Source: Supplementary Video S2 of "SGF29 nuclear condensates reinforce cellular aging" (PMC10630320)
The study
The authors examine SGF29, a histone-reading subunit of the SAGA transcriptional coactivator complex, in human mesenchymal progenitor cells (hMPCs) and fibroblasts, asking how it is organised in the nucleus and whether this matters for cellular senescence.

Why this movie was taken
It is a fluorescence recovery after photobleaching (FRAP) test in a living hMPC expressing EGFP-tagged SGF29 from a lentivirus (the caption names no mutation, so presumably wild type). Green is EGFP-SGF29, a nuclear protein; there is no other marker. Single panel, Zeiss LSM900 confocal. One punctum was selected and bleached with a 488 nm laser at full power; the dotted circle presumably marks it. Images were collected about every 1 s. The printed clock runs from -1 s to 18 s, with negative time presumably before the bleach; many movie frames may repeat the same image. Scale bar 10 µm.

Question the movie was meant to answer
What happens to the EGFP-SGF29 signal in the circled spot after the laser pulse, and over what time, compared with the rest of the nucleus?

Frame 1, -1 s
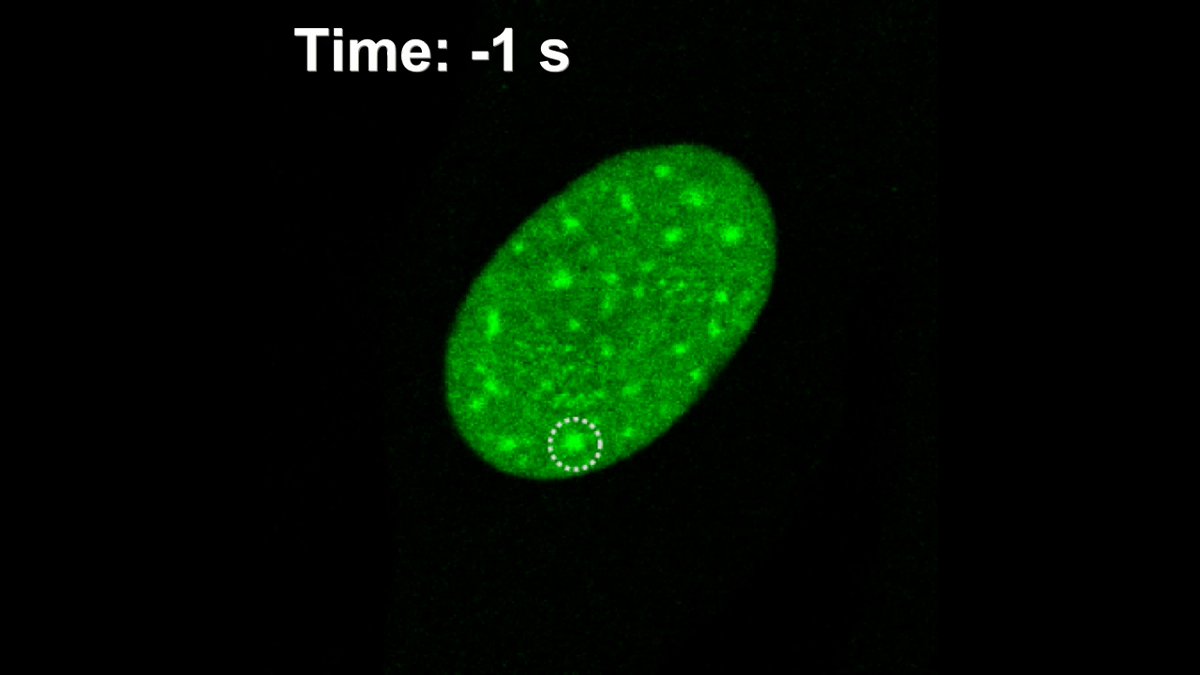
SGF29 belongs to the acetyltransferase module shared by the SAGA and ATAC coactivator complexes. In other work, its tandem Tudor domains bind methylated lysine 4 of histone H3, the mark of active promoters, and so help GCN5 or PCAF acetylate nearby histones. In this living hMPC, EGFP-SGF29 sits almost entirely in the nucleus, and the cytoplasm is close to background. The nucleus holds two pools: a diffuse one filling the nucleoplasm, and a few dozen puncta of differing size and brightness in which the protein is concentrated, scattered from the interior to near the nuclear edge. The diffuse pool is substantial, so there is plenty of SGF29 outside the puncta that could exchange with them.

A still image cannot say what holds a punctum together. It could be a dynamic condensate, a cluster of chromatin binding sites, enrichment in an existing body such as a speckle, or a stable aggregate favoured by lentiviral expression. Bleaching will permanently darken the EGFP in one punctum, so any returning signal must come from unbleached molecules moving in. Fast return would mean rapid turnover, though that alone would not prove phase separation; little return would mean tightly held protein. The circled punctum near one end of the nucleus is intact and among the brightest. Its core is saturated, so its starting SGF29 level is a lower limit, and distant unbleached puncta can serve as controls.

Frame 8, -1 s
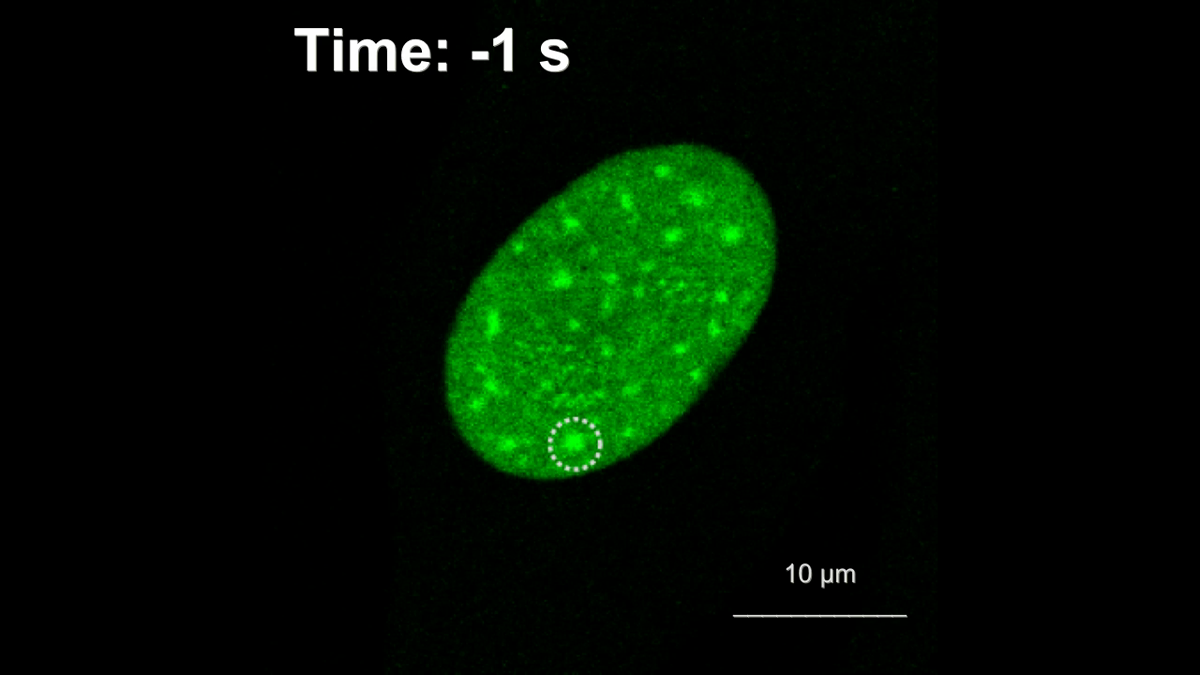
SGF29 has not visibly changed: the clock still reads -1 s and the nucleus appears to be the same pre-bleach image, held while the scale is added. The unchanging puncta therefore say nothing about stability, since no new time point has been sampled.

The scale does give the distances that matter for exchange. The nucleus is roughly 23 by 14 µm, the circled punctum about 1 µm across, and the circle about 3 µm wide, so if the circle matches the bleached area, the pulse will also darken some of the diffuse SGF29 around the punctum. Freely diffusing nuclear proteins can cross such a distance in well under a second, whereas SGF29 carried in the megadalton-sized SAGA complex or pausing on chromatin would probably be slower. With images about 1 s apart, the surrounding nucleoplasm could partly refill before it is next seen, so a slower return in the punctum itself would point to retention there.

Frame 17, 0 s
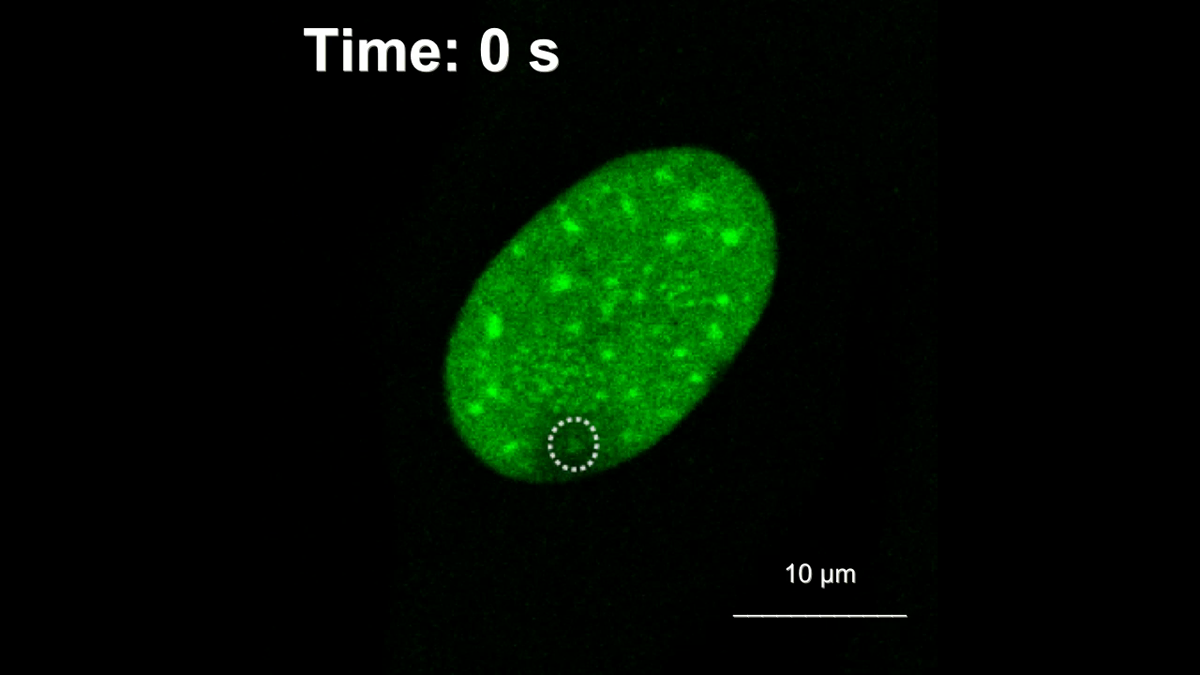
The laser pulse has destroyed most of the EGFP fluorescence on SGF29 in the circled punctum: in the first image afterwards it has about 28% of its earlier signal relative to the far end of the nucleus. The SGF29 protein itself is probably still there, just dark. The faint remnant is still about 1.7 times brighter than the nucleoplasm beside it, because the pulse dimmed both alike; it could be incompletely bleached protein or the first unbleached molecules entering.

The loss spreads several micrometres beyond the circle, fading gradually. Mobile SGF29 carrying bleached EGFP outward would produce this gradient, though stray laser light could too. The nearest puncta also dim, while distant ones stay bright and remain good controls. In U2OS cells, EGFP-SGF29 diffused as two pools, at about 7.5 and 1.3 µm²/s, against 31 for free EGFP (PMC5599802), so a visible shadow is plausible.

The latest image has a shallower but also narrower shadow, and the whole nucleus is about 3% brighter. Diffusion would widen the shadow and could not add fluorescence to the nucleus, so this step cannot be read as SGF29 returning; this image may belong before the first bleached one. The bleached image first appears under the -1 s label, so the printed clock is good only to about a second.

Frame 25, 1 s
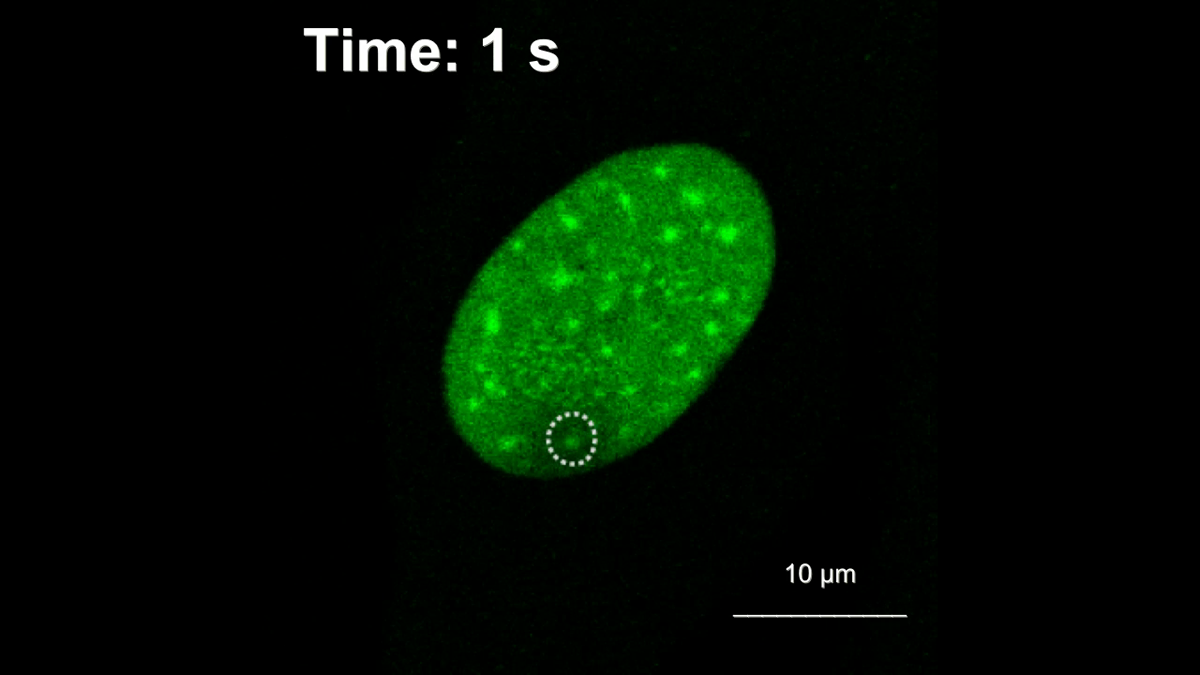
Unbleached SGF29 is entering the circled punctum and concentrating there again: in the one new image, the faint remnant has become a compact spot with about 44% of its pre-pulse signal relative to the far end, and about 1.9 times brighter than the nucleoplasm around it. Distant puncta have not brightened, so this is local exchange. Incomplete bleaching alone would not make the spot grow brighter.

The spot lies where the old punctum was, so whatever captures SGF29 there, whether chromatin sites, partner proteins or a condensate, probably survived the pulse. Incoming molecules can occupy it only as bleached ones leave or if sites are vacant, so at least part of its SGF29 probably turns over within seconds.

The surrounding shadow is less deep inside the circle than just after the pulse but reaches further into the nucleus, as expected when bleached SGF29 spreads outward while fluorescent SGF29 spreads in. The punctum is therefore refilling from a nucleoplasm still strongly short of fluorescent SGF29. Its early recovery may be limited by delivery through that depleted zone as well as by release from binding, and its rate cannot be read simply as a residence time.

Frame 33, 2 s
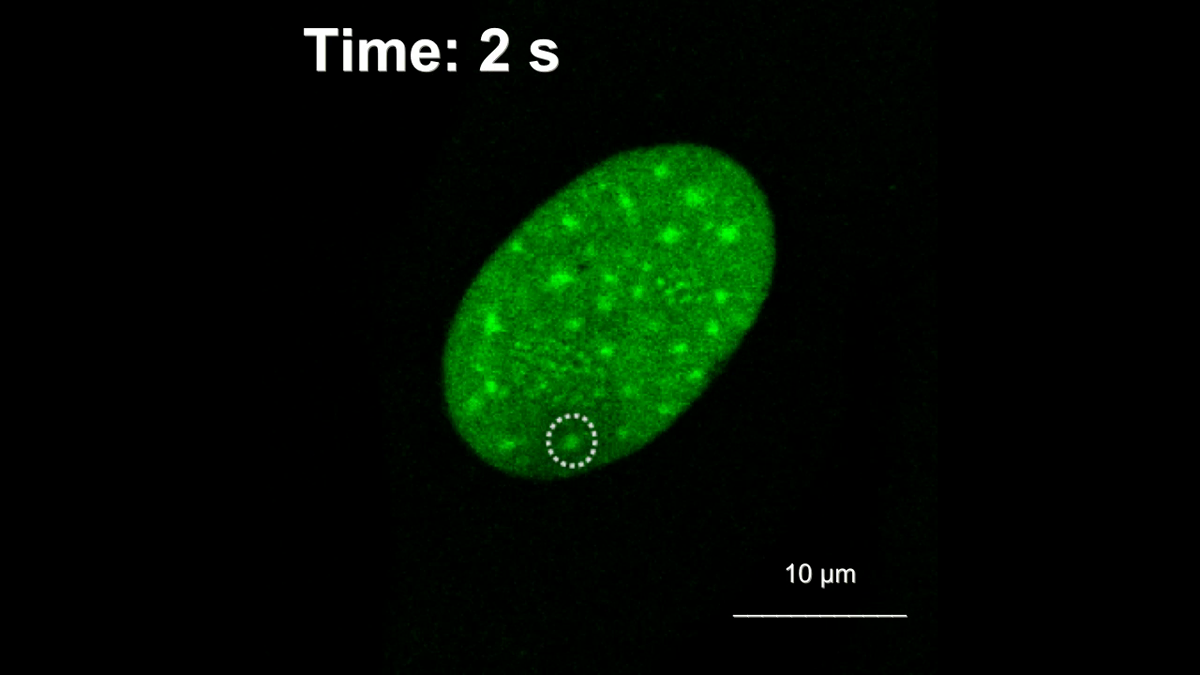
The circled punctum keeps exchanging bleached SGF29 for fluorescent SGF29: in the one new image of this interval it is brighter and fuller, about 1 µm across, with roughly 56% of its pre-pulse signal relative to the far end. It is still dimmer than the distant control puncta, which have not brightened.

The shadow is filling in as fluorescent SGF29 spreads in from the rest of the nucleus, but the nucleoplasm beside the punctum still has only about half its earlier level. The punctum rises in step with it. If bleached molecules took many seconds to leave, the punctum would lag behind its refilling surroundings; instead it is about 1.9 times brighter than the adjacent nucleoplasm, at least as strong a contrast as could be measured before the pulse. SGF29 in the punctum therefore probably trades places with its immediate surroundings about as fast as the images are taken, and delivery through the depleted nucleoplasm sets the pace. The pre-pulse contrast is a lower limit because the spot was saturated, so some slower release cannot be excluded.

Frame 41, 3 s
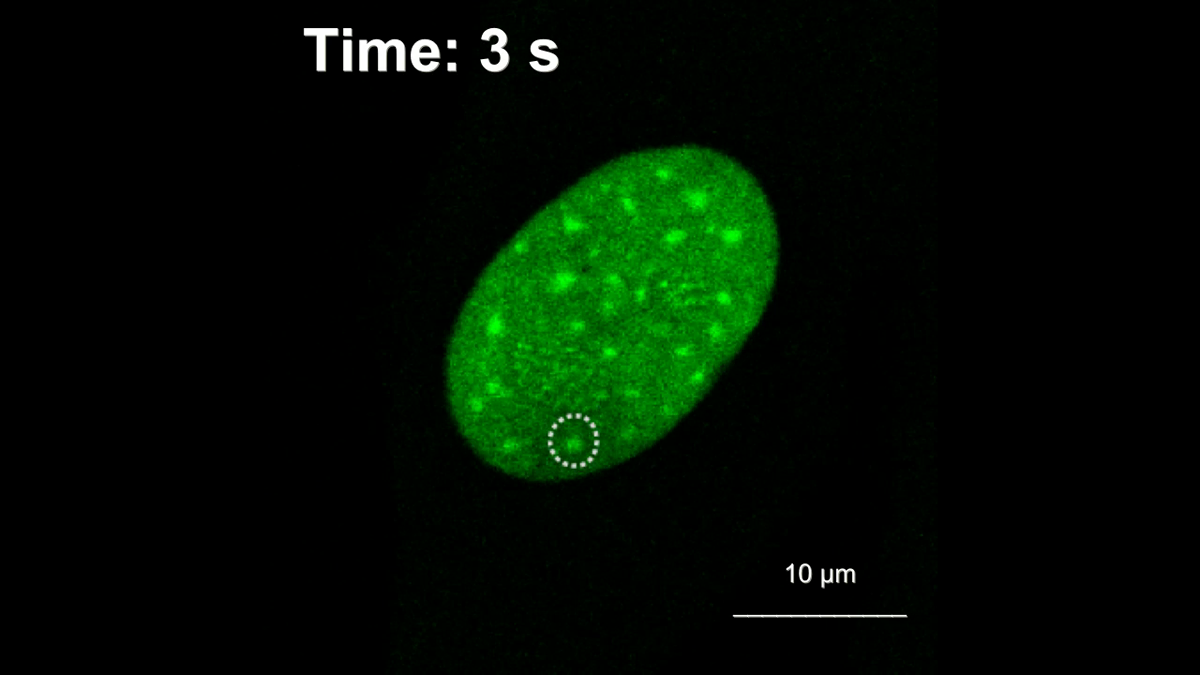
The circled punctum is still gaining fluorescent SGF29, but the step is small: in the one new image of this interval it reaches about 61% of its pre-pulse signal relative to the far end, and it remains dimmer than the strongest distant puncta. Those controls have not brightened, so the gain still fits local exchange.

The nucleoplasm around the punctum has filled in further but is still almost 40% darker than at the far end. The punctum's brightness relative to this nucleoplasm is unchanged, near 1.9-fold, so it is tracking its surroundings rather than lagging behind them. Delivery of fluorescent SGF29 across the nucleus therefore still appears to limit recovery, with no clear sign that slow release has taken over.

The whole cell, including its faint cytoplasmic edge, has moved by about 0.2 µm in the picture, so this is not movement of the nucleus within the cell. The larger puncta keep their arrangement: these structures hold their places over seconds while the SGF29 in at least the circled one turns over.

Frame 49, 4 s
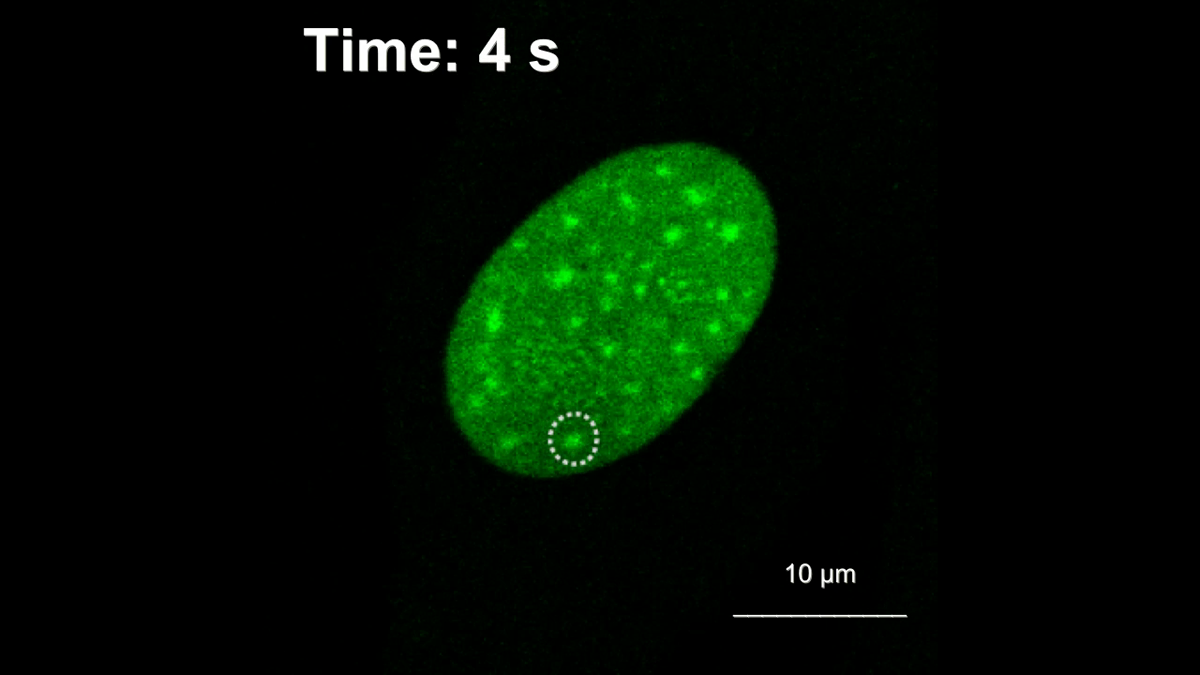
The circled punctum is still trading bleached SGF29 for fluorescent SGF29: in the one new image of this interval it is clearly brighter and more compact, at about 70% of its pre-pulse signal relative to the far end. It now resembles many mid-sized puncta, though it is still short of the strongest ones. Distant controls have not brightened, so a change in laser or detection is unlikely to explain the gain.

The nucleoplasm around the punctum is also still filling, by about a tenth in this step, yet remains about a third darker than the far end. Punctum and surroundings are rising together and the contrast between them holds near 1.9-fold. Slow release of bleached SGF29 would instead make the punctum lag. Exchange between punctum and nearby nucleoplasm is thus probably fast, and supply of fluorescent molecules from the distant nucleoplasm slow. The punctum also keeps its position relative to its neighbours, which supports the view that the structure stays in place while its SGF29 turns over.

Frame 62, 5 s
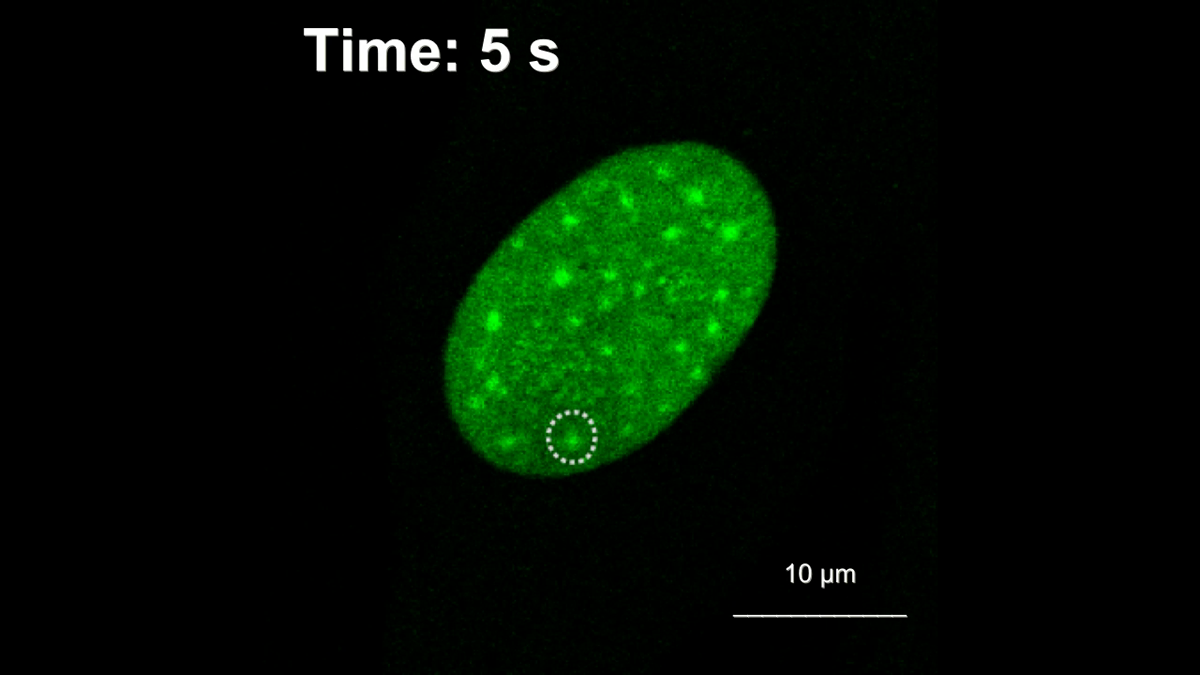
The circled punctum made no clear further gain in fluorescent SGF29: in the one new image of this interval its spot is about as bright as before, perhaps slightly dimmer, and still short of the strongest distant puncta. Exchange has probably not stopped. The change is no larger than the scatter between images, whereas the first seconds brought obvious steps.

The nucleoplasm around the punctum did keep filling slightly, but it is still more than a quarter darker than the far end. Incoming SGF29 therefore still includes many bleached molecules, and a shortfall in the punctum is expected even if all of its SGF29 exchanges. Slowly leaving or stably held SGF29 could add to that shortfall. One flat step cannot distinguish a plateau from a slow tail.

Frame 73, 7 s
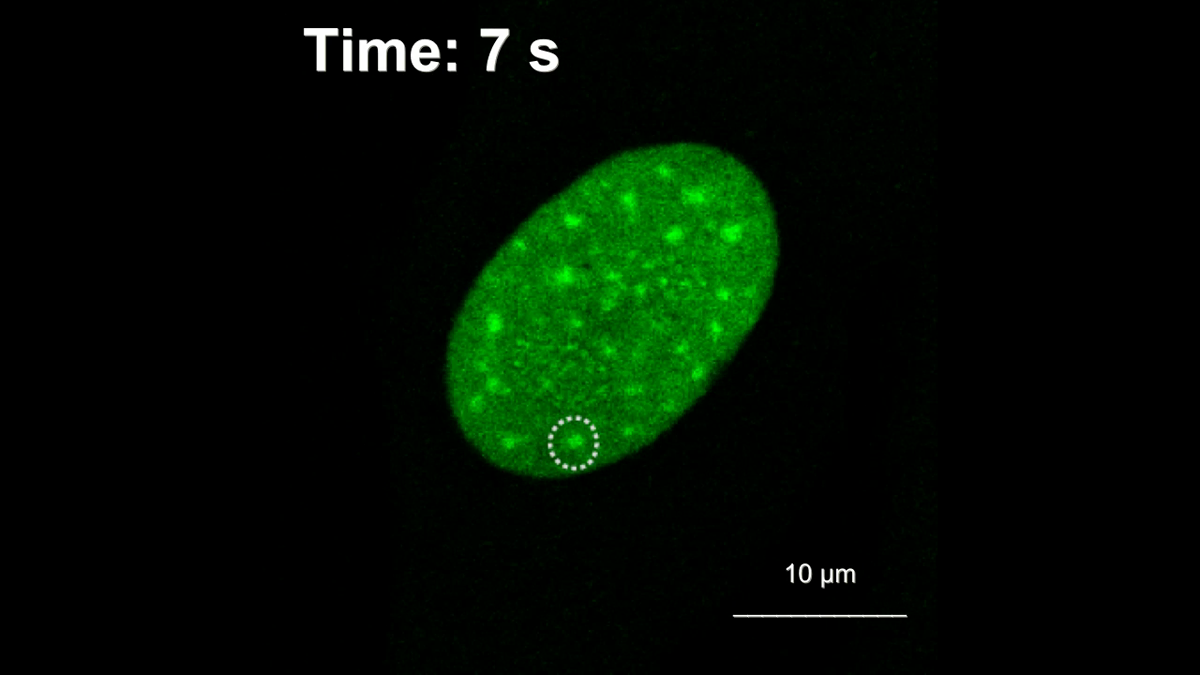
The circled punctum has resumed its net gain of fluorescent SGF29: over two new images it becomes brighter and fuller, reaching about 75% of its pre-pulse signal relative to the far end, now clearly stronger than at 5 s though still short of the brightest distant punctum. The flat step in my last note was therefore probably scatter within a slower rise, not the plateau of an immobile remainder. Distant large puncta have not brightened, so the gain is not a general rise in signal.

The nucleoplasm around the punctum has risen as well, but it is still roughly a fifth darker than the far end, whereas before the pulse it was slightly brighter. Early recovery was quick while fluorescent SGF29 was flooding into the most depleted zone; the slower gain now matches the slower levelling of a bleached zone that has spread over several micrometres. Punctum and nearby nucleoplasm keep a similar ratio, so delivery across the nucleus still explains the pace without needing slow release from sites.

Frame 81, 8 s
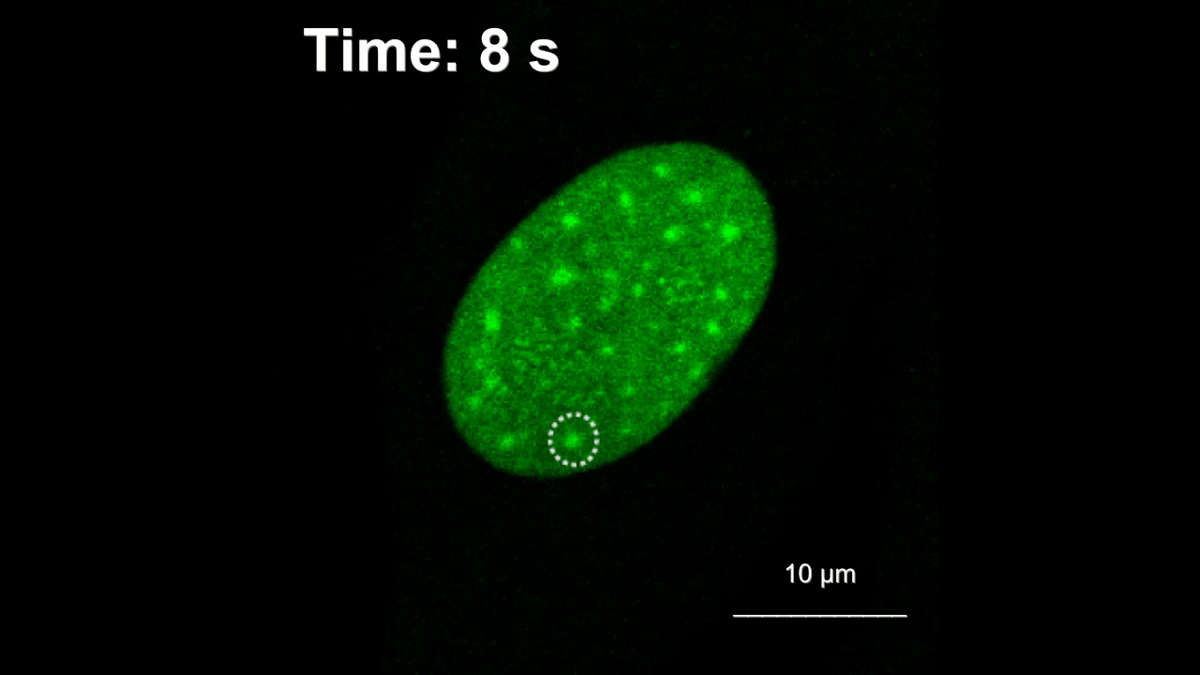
The circled punctum gives no new information here: the image shown at 8 s is the one already shown at 6 s, placed about 0.2 µm away, with the same puncta and the same fine SGF29 specks. Its spot therefore cannot show whether the gain at 7 s was held, and a small neighbour that looks blurred again is not evidence of SGF29 loss or of a focus change.

Because an identical image has been moved together with its nucleus, small displacements of the nucleus in this movie cannot be taken as movement of the living cell. What does remain informative is the arrangement of puncta relative to each other, which has stayed constant through the separate images so far. At the last real time point the nucleoplasm beside the punctum was still about a fifth darker than at the far end, so mixing across the nucleus was incomplete.

